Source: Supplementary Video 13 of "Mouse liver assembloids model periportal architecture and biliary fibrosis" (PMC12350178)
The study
The authors mix three cell types from adult mouse liver, namely hepatocyte organoids, cholangiocytes (bile duct cells) and portal mesenchymal cells, into 3D "assembloids" in Matrigel, and test how far these resemble the region around the portal vein.

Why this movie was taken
It is a live functional test with cholyl-L-lysyl-fluorescein (CLF), a fluorescent bile acid analogue. According to the methods, CLF (10 µg/ml) is added one frame after imaging starts, and whole assembloids are filmed at 37 °C on a light-sheet microscope. CLF is shown in a pseudo-colour scale running from blue (low) through green, yellow and red to white (high). Magenta, labelled "nuc-tdTomato chol", marks cholangiocytes by a nuclear tdTomato reporter. Hepatocytes and mesenchyme have no colour of their own here. Single panel; the clock is in minutes, 0 to 1395, about 15 min between distinct frames (some frames are repeated). Scale bar 100 µm. Whether frames are projections or single planes, and the exact cell ratio, are not stated.

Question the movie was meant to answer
Where and when does CLF signal appear in the assembloid, and how is it placed relative to the cholangiocytes?

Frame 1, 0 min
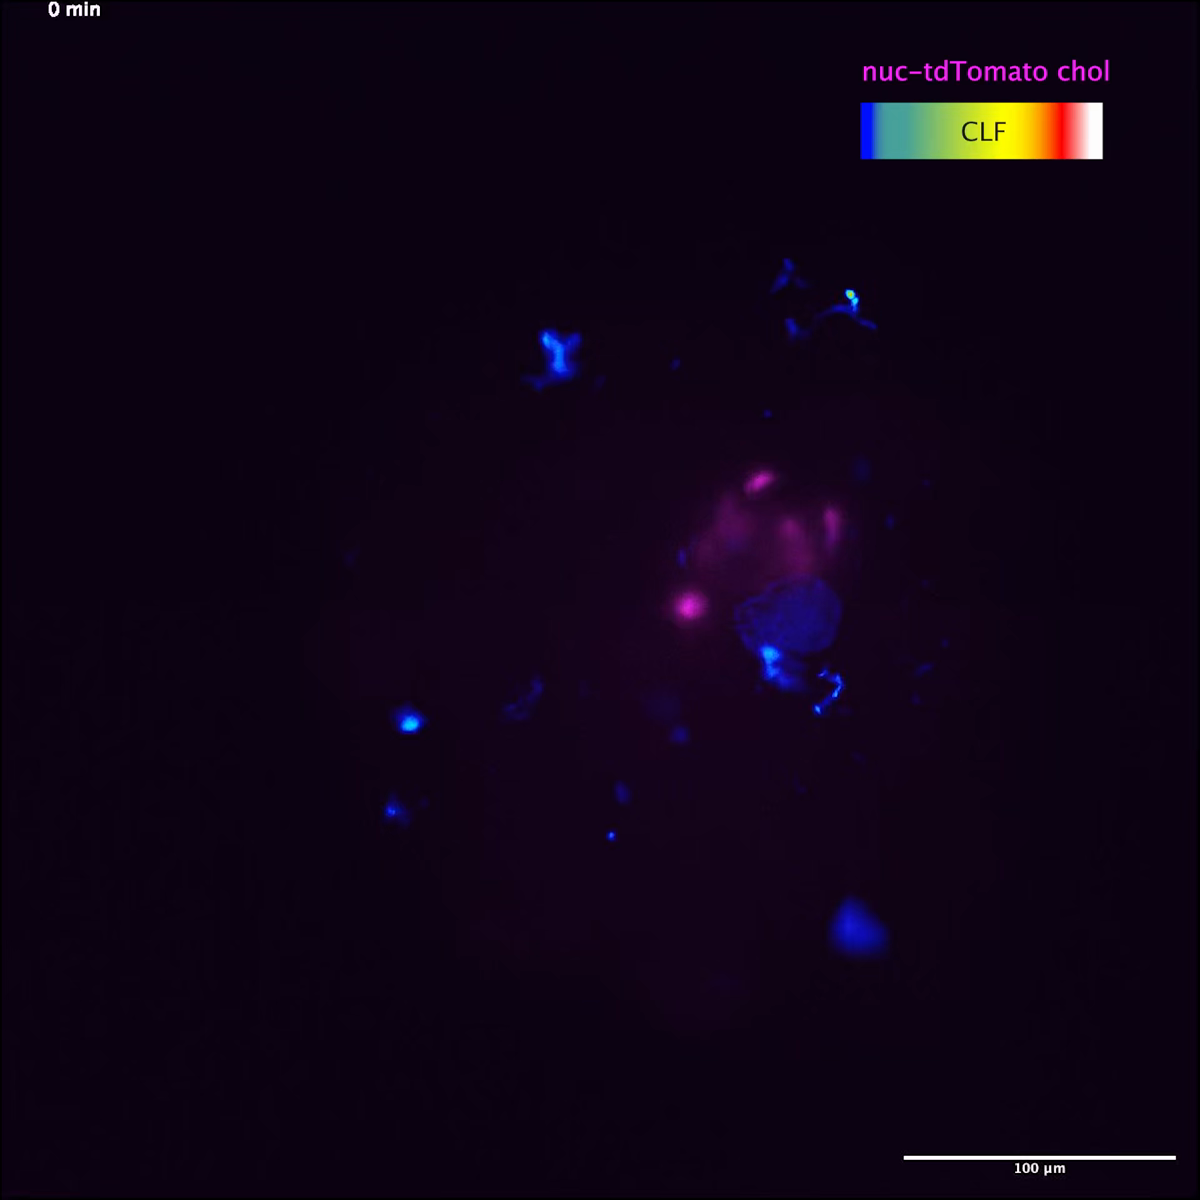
The assembloid rebuilds, in miniature, the liver tissue around the portal vein. In the liver, hepatocytes take bile acids from blood through basolateral carriers such as NTCP and OATPs, then pump them with ATP-driven exporters, chiefly BSEP, into canaliculi, narrow lumens sealed by tight junctions between neighbouring hepatocytes. Canaliculi drain into ducts lined by cholangiocytes, while portal mesenchyme surrounds and supports the ducts. CLF follows this route through only some of these carriers: it enters by OATPs and not by NTCP [PMC12169615], and probably leaves mainly by MRP2. It will test whether hepatocytes here can take up and secrete a bile acid analogue, and whether the product reaches the cholangiocytes. Accumulation beside them would fit a connection, but would not by itself prove flow into a duct lumen.

At 0 min the system is at its pre-dye baseline. A few cholangiocyte nuclei, some sharp and some blurred by depth, form a loose group about 60 µm across on one side of the assembloid, perhaps around a small duct-like structure, though no lumen is visible. Since CLF is added one frame later, the signal already in its channel is probably autofluorescence from lumen contents, debris or pigment. It includes a rounded body touching the cholangiocyte group, a branched structure beneath it and a few lobed or branched structures at the edge. The rest of the hepatocytes and mesenchyme remain dark, so later signal must be judged against these pre-existing structures.

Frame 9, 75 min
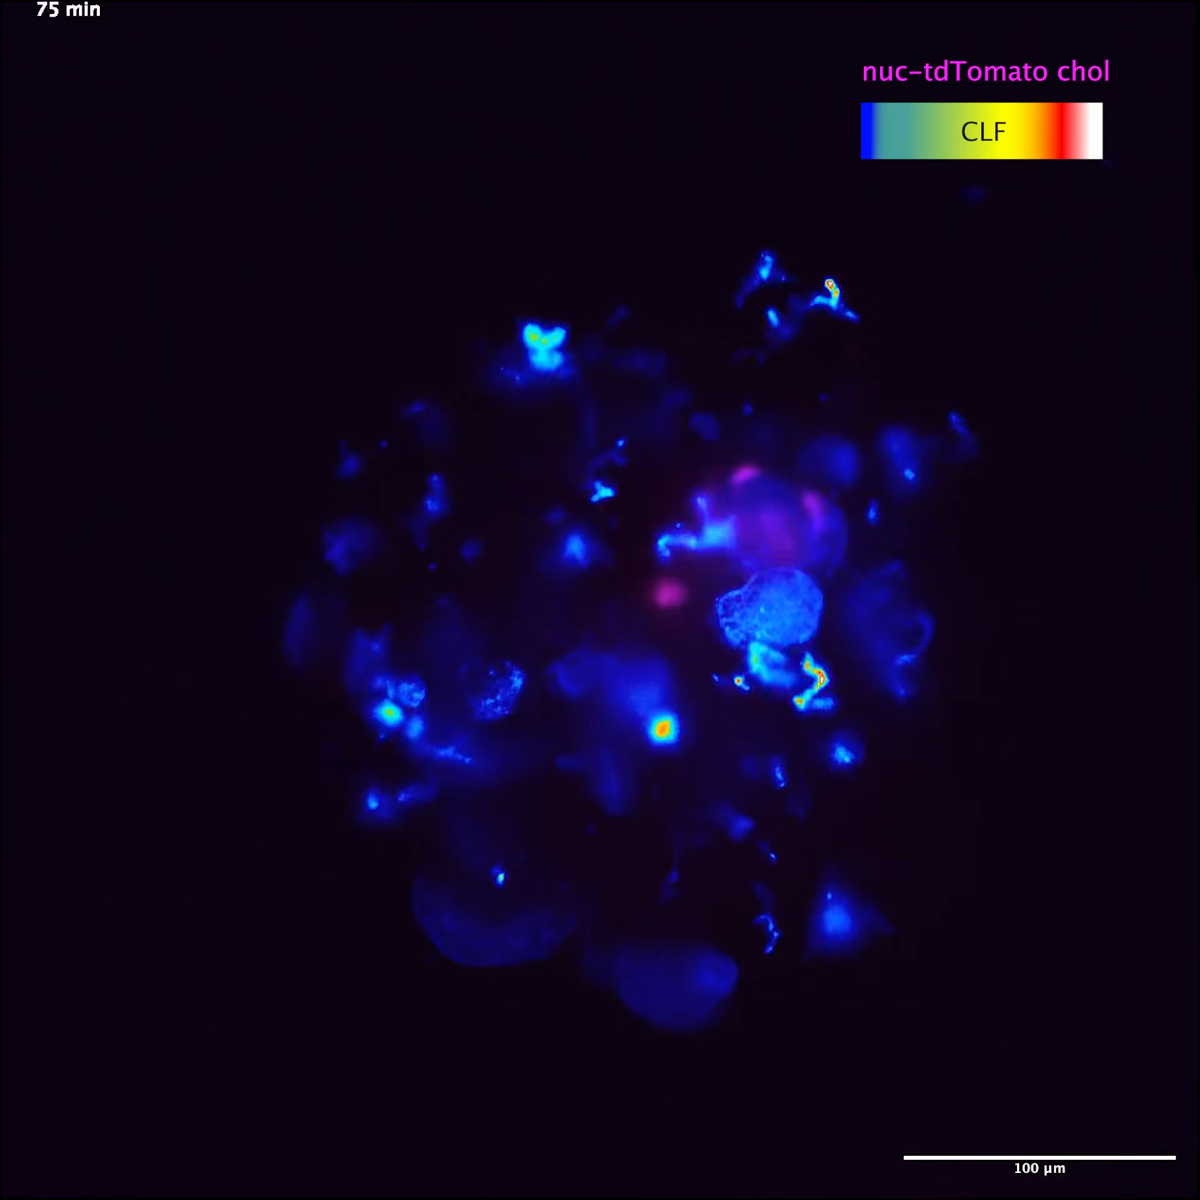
Hepatocytes are probably now taking up CLF and exporting it into canaliculi. By 30 min, narrow bent or branched structures are lit across the assembloid, some far brighter than the diffuse signal around them. That contrast suits active pumping into small sealed lumens better than passive dye entry, although binding to debris could also give compact bright spots. Rounded domains at the assembloid's edge fill more slowly and stay dim, perhaps cell bodies or wider lumens.

Emptying starts early too. A bent canaliculus-like structure below the granular body is hot at 30–45 min, loses most of its CLF by 60 min and refills by 75 min while most other structures keep brightening, as a contracting canaliculus might. The branched structure under the granular body, lit at 0 min, is dark at 15–30 min and returns from 45 min, so small changes in depth are also possible.

The cholangiocyte group gains a rounded CLF haze among its nuclei, and a branched process touching its side brightens steadily to 75 min. This could be a canaliculus meeting a duct-like lumen, but cholangiocyte uptake or overlap in depth would look similar, and no moving front shows flow direction. The granular body also brightens; it may be a lumen or a leaky dying cell. Several structures lit at 0 min accumulate CLF, so some were probably already canaliculi.

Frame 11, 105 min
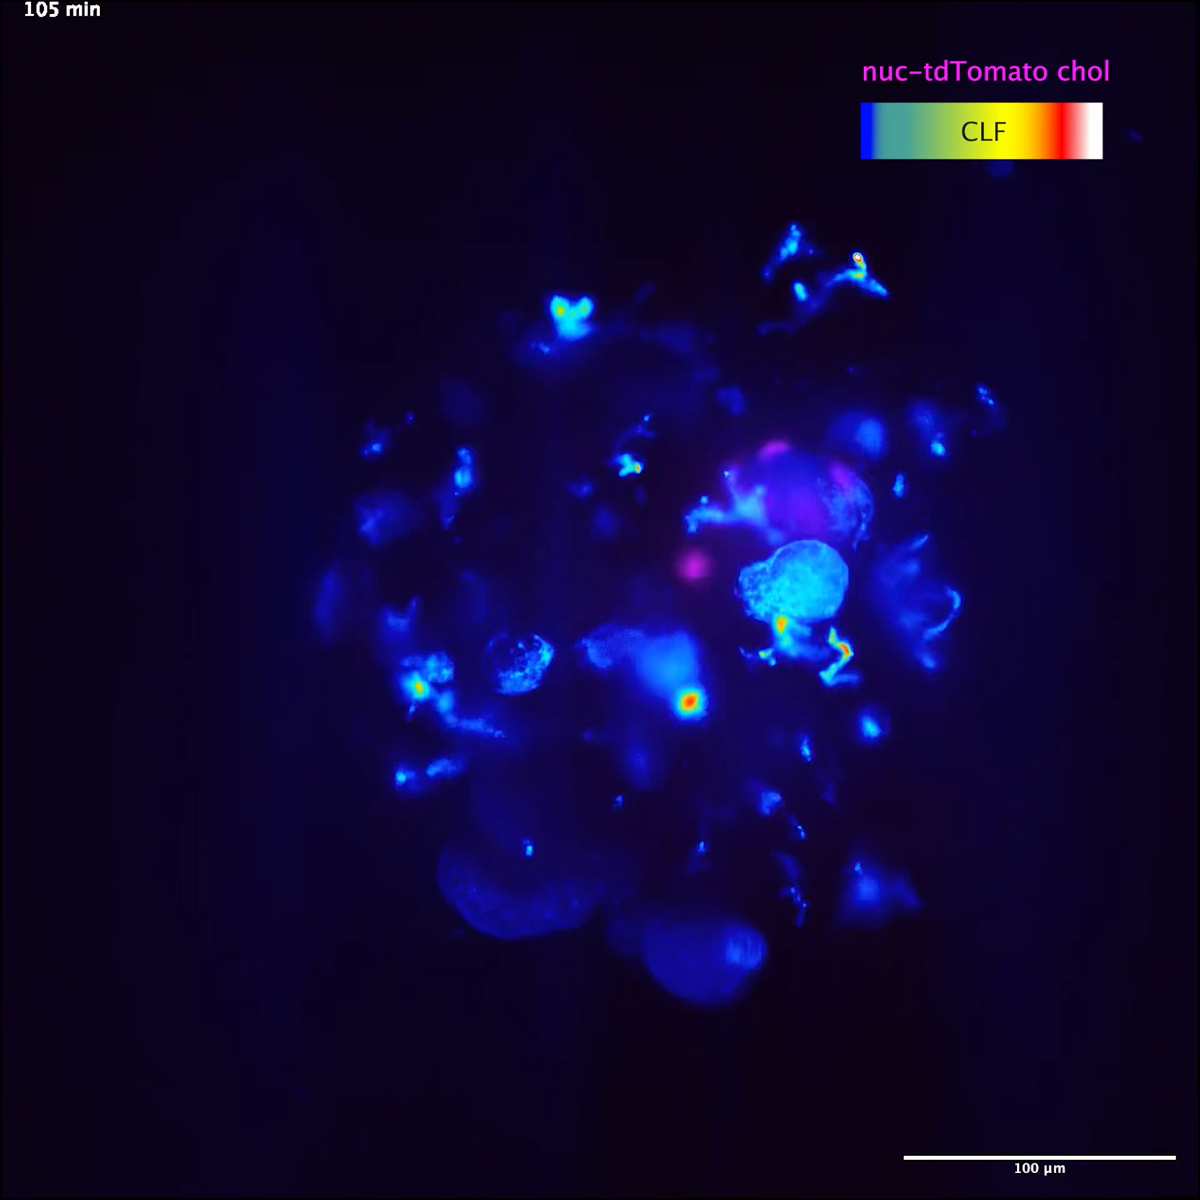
The hepatocyte network is still loading CLF, but the gain has shifted from the narrow canaliculus-like structures to wider compartments. The brightest narrow ones have largely levelled off; the bent one below the granular body dips again at 90 min and mostly recovers by 105 min, while the body itself brightens steadily. By 90 min its junction with the structure beneath has become a hot spot, which persists. Canaliculi may be draining into a wider lumen here, but the whole assembloid drifts, so a change in depth could also expose a bright neck. The blurred domain at the centre also fills, beside a hot spot that hardly changes.

Among the cholangiocytes, the haze strengthens, and a fine granular CLF patch appears by 90 min on the side opposite the branched process, then brightens. This could be lumen filling, cholangiocyte uptake or overlying hepatocytes; the nuclear marker cannot show which.

The granular body is almost 40 µm wide, so my single dying cell now seems less likely than a dilated lumen or cell cluster; it has no visible tdTomato nuclei.

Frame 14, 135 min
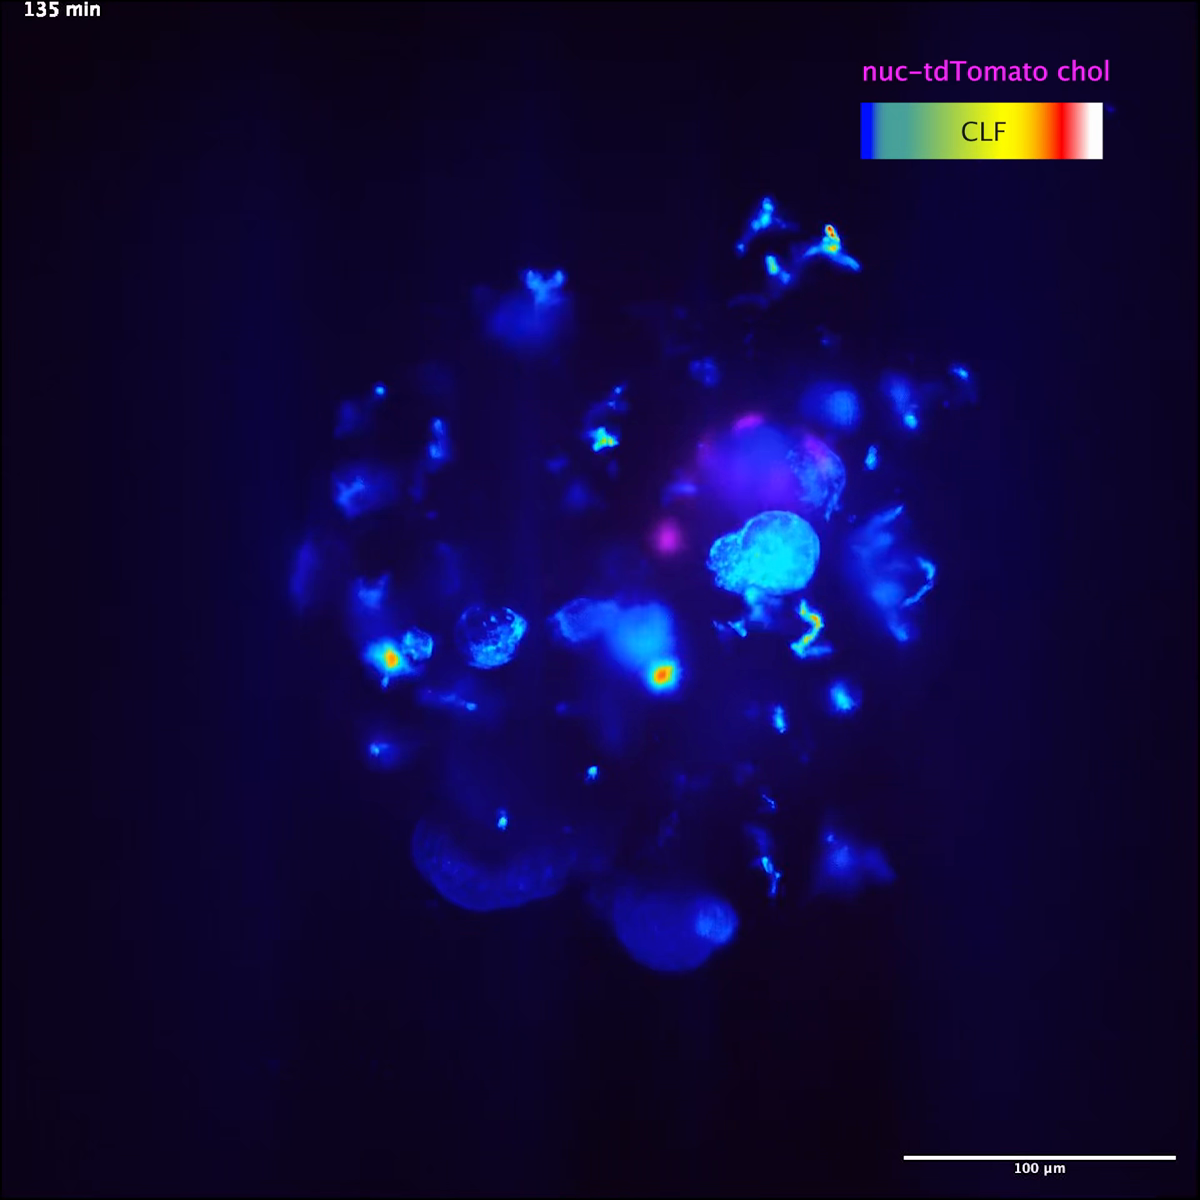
The larger compartments keep holding or gaining CLF, which suggests that hepatocyte uptake and export continue. Among the cholangiocytes, the rounded haze, now about 40 µm across, is stronger and clearer, with several tdTomato nuclei around its edge. That arrangement fits a duct-like lumen filling with bile acid better than before, though CLF inside the cholangiocytes or out-of-focus signal remains possible.

The branched process beside this group, built up over an hour, almost vanishes between 105 and 120 min, and the hot spot below the granular body is lost in the same step. Canaliculi can empty by actomyosin contraction, so drainage into the haze is tempting. However, distant structures also change as the assembloid drifts, and one two-lobed structure brightens, then fades and blurs by 135 min, so a shift in depth is more likely.

The hot spot I called persistent is therefore weak evidence for drainage into the granular body, which stays bright without it.

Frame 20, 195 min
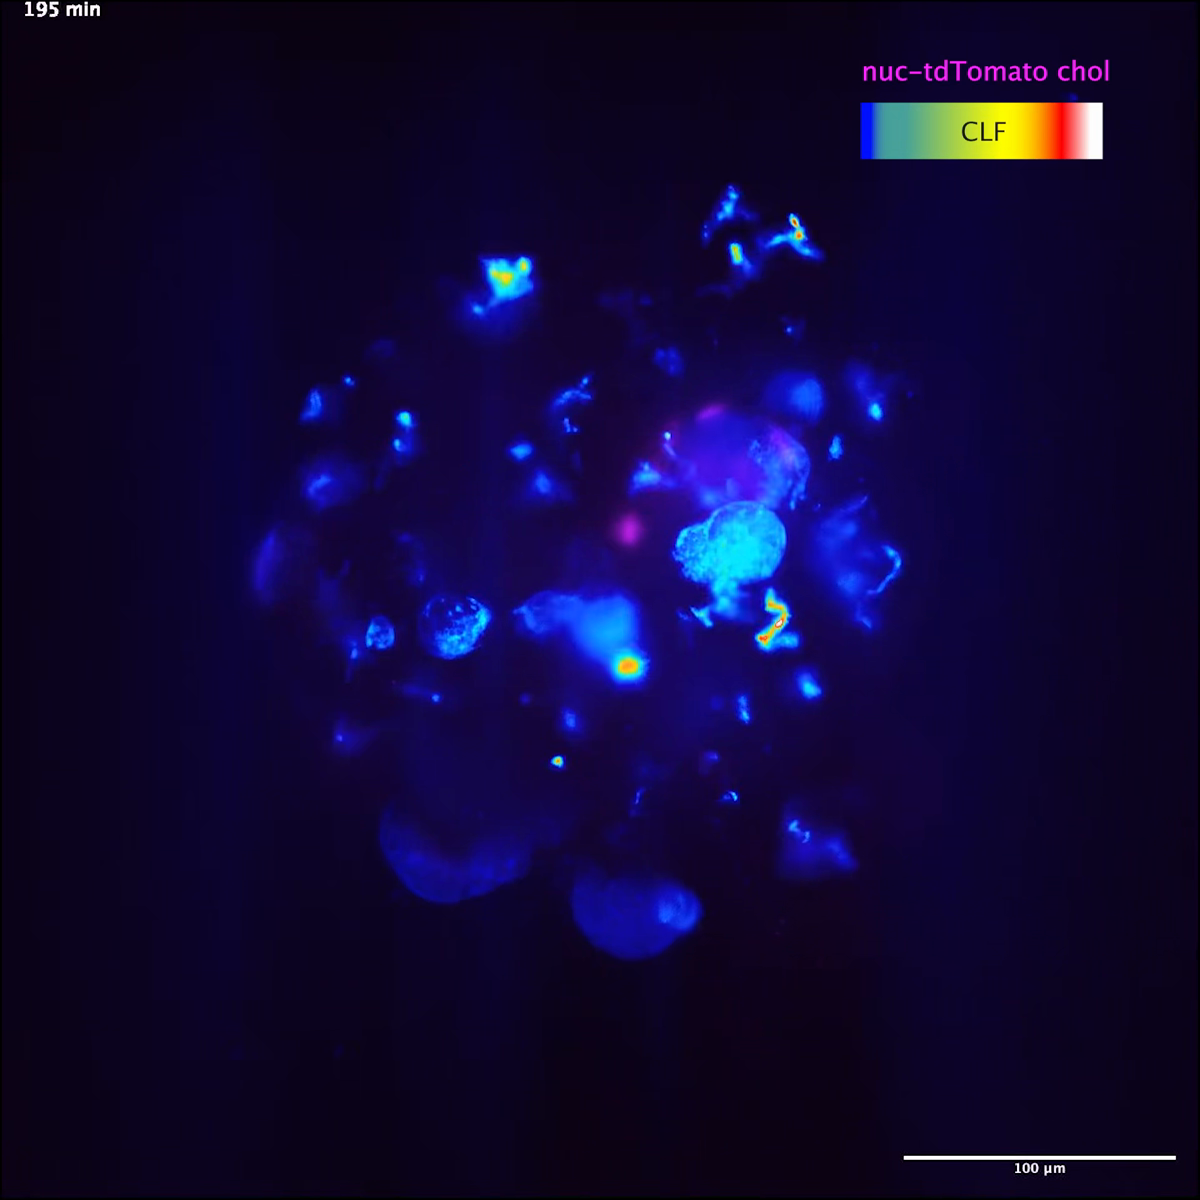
Hepatocytes are probably still pumping CLF into narrow lumens, while the larger compartments, already full by about 120 min, stay at a plateau. The bent canaliculus-like structure below the granular body is brighter by 165 min and stays so, and the two-lobed structure at the assembloid's edge recovers strongly. The granular body, the blurred central domain and the rounded peripheral domains hardly change, as if entry now roughly matches loss.

Beside the cholangiocytes, on the side where the branched process vanished, a branched CLF structure returns from 150 min, with a thin strand and bright tip against the rounded haze. Canaliculi can empty and refill, but if this is the same process, its return in the same step as the two-lobed structure's also fits a shift in depth. It strengthens the case for canaliculi lying close to a duct-like lumen, yet the haze itself fades by about a third from 150 to 195 min, so delivery into it is not shown. The uppermost tdTomato nucleus has also dimmed since 135 min, so the haze may be leaving focus; drainage or uptake would look the same.

Two hot spots elsewhere disappear within single 15-minute steps, one after brightening. Contraction or rupture could empty them, but movement out of view during the continuing drift is equally plausible.

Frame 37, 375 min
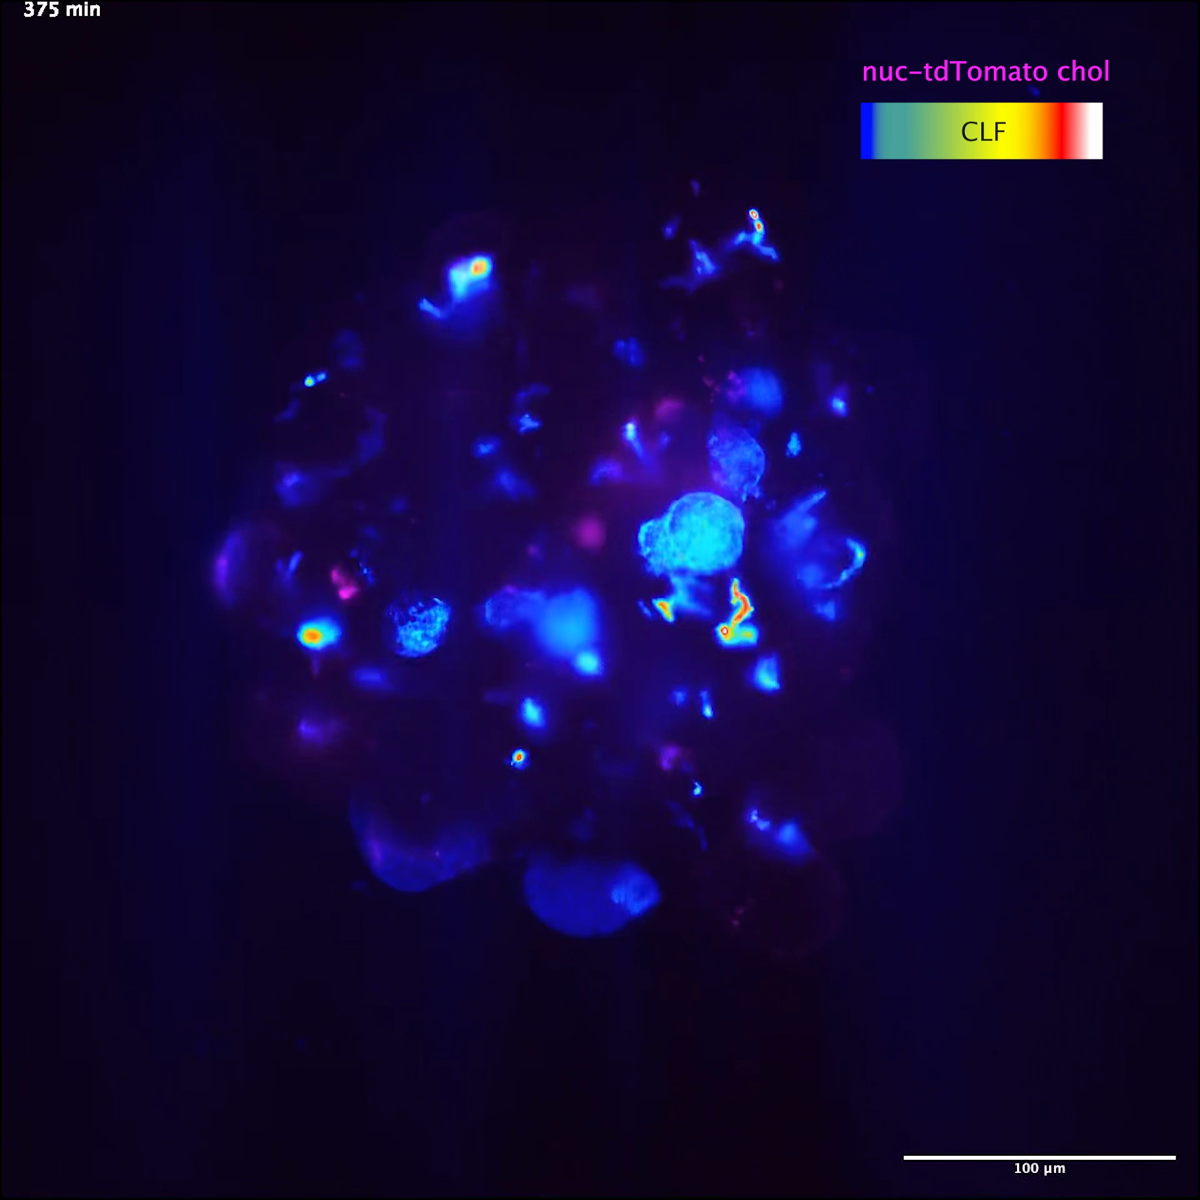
Hepatocytes probably still export CLF into small sealed lumens, which empty and refill separately. The bent canaliculus-like structure loses most of its CLF between 210 and 225 min, then recovers and exceeds its 195 min level by 345 min. A neighbouring branch below the granular body develops a hot spot from 270–285 min. The two-lobed edge structure instead fades within one step at 270 min, stays dim to 345–360 min, and has one hot lobe by 375 min; a blurred body shows beneath it while it is dim, as at 135 min, so a depth shift fits this loss best. The hot spot beside the central domain weakens at 360 min. The granular body stays at its plateau.

Among the cholangiocytes, the rounded haze keeps fading and is only a faint remnant by 285 min, while the granular patch beside it remains as a separate rounded body. CLF could have drained or been taken back by cholangiocytes, but the tdTomato nuclei dim over the same hours, so the lumen may have moved out of focus. My lumen-filling reading is therefore weaker. A thin CLF branch reappears among these nuclei, clear by 345 min, again showing proximity, not delivery.

Speckled tdTomato-channel signal appears far from the group from about 255 min, and the channel rises faintly across the whole assembloid. Cholangiocytes entering view could explain the speckles, but the general rise suits autofluorescence better.

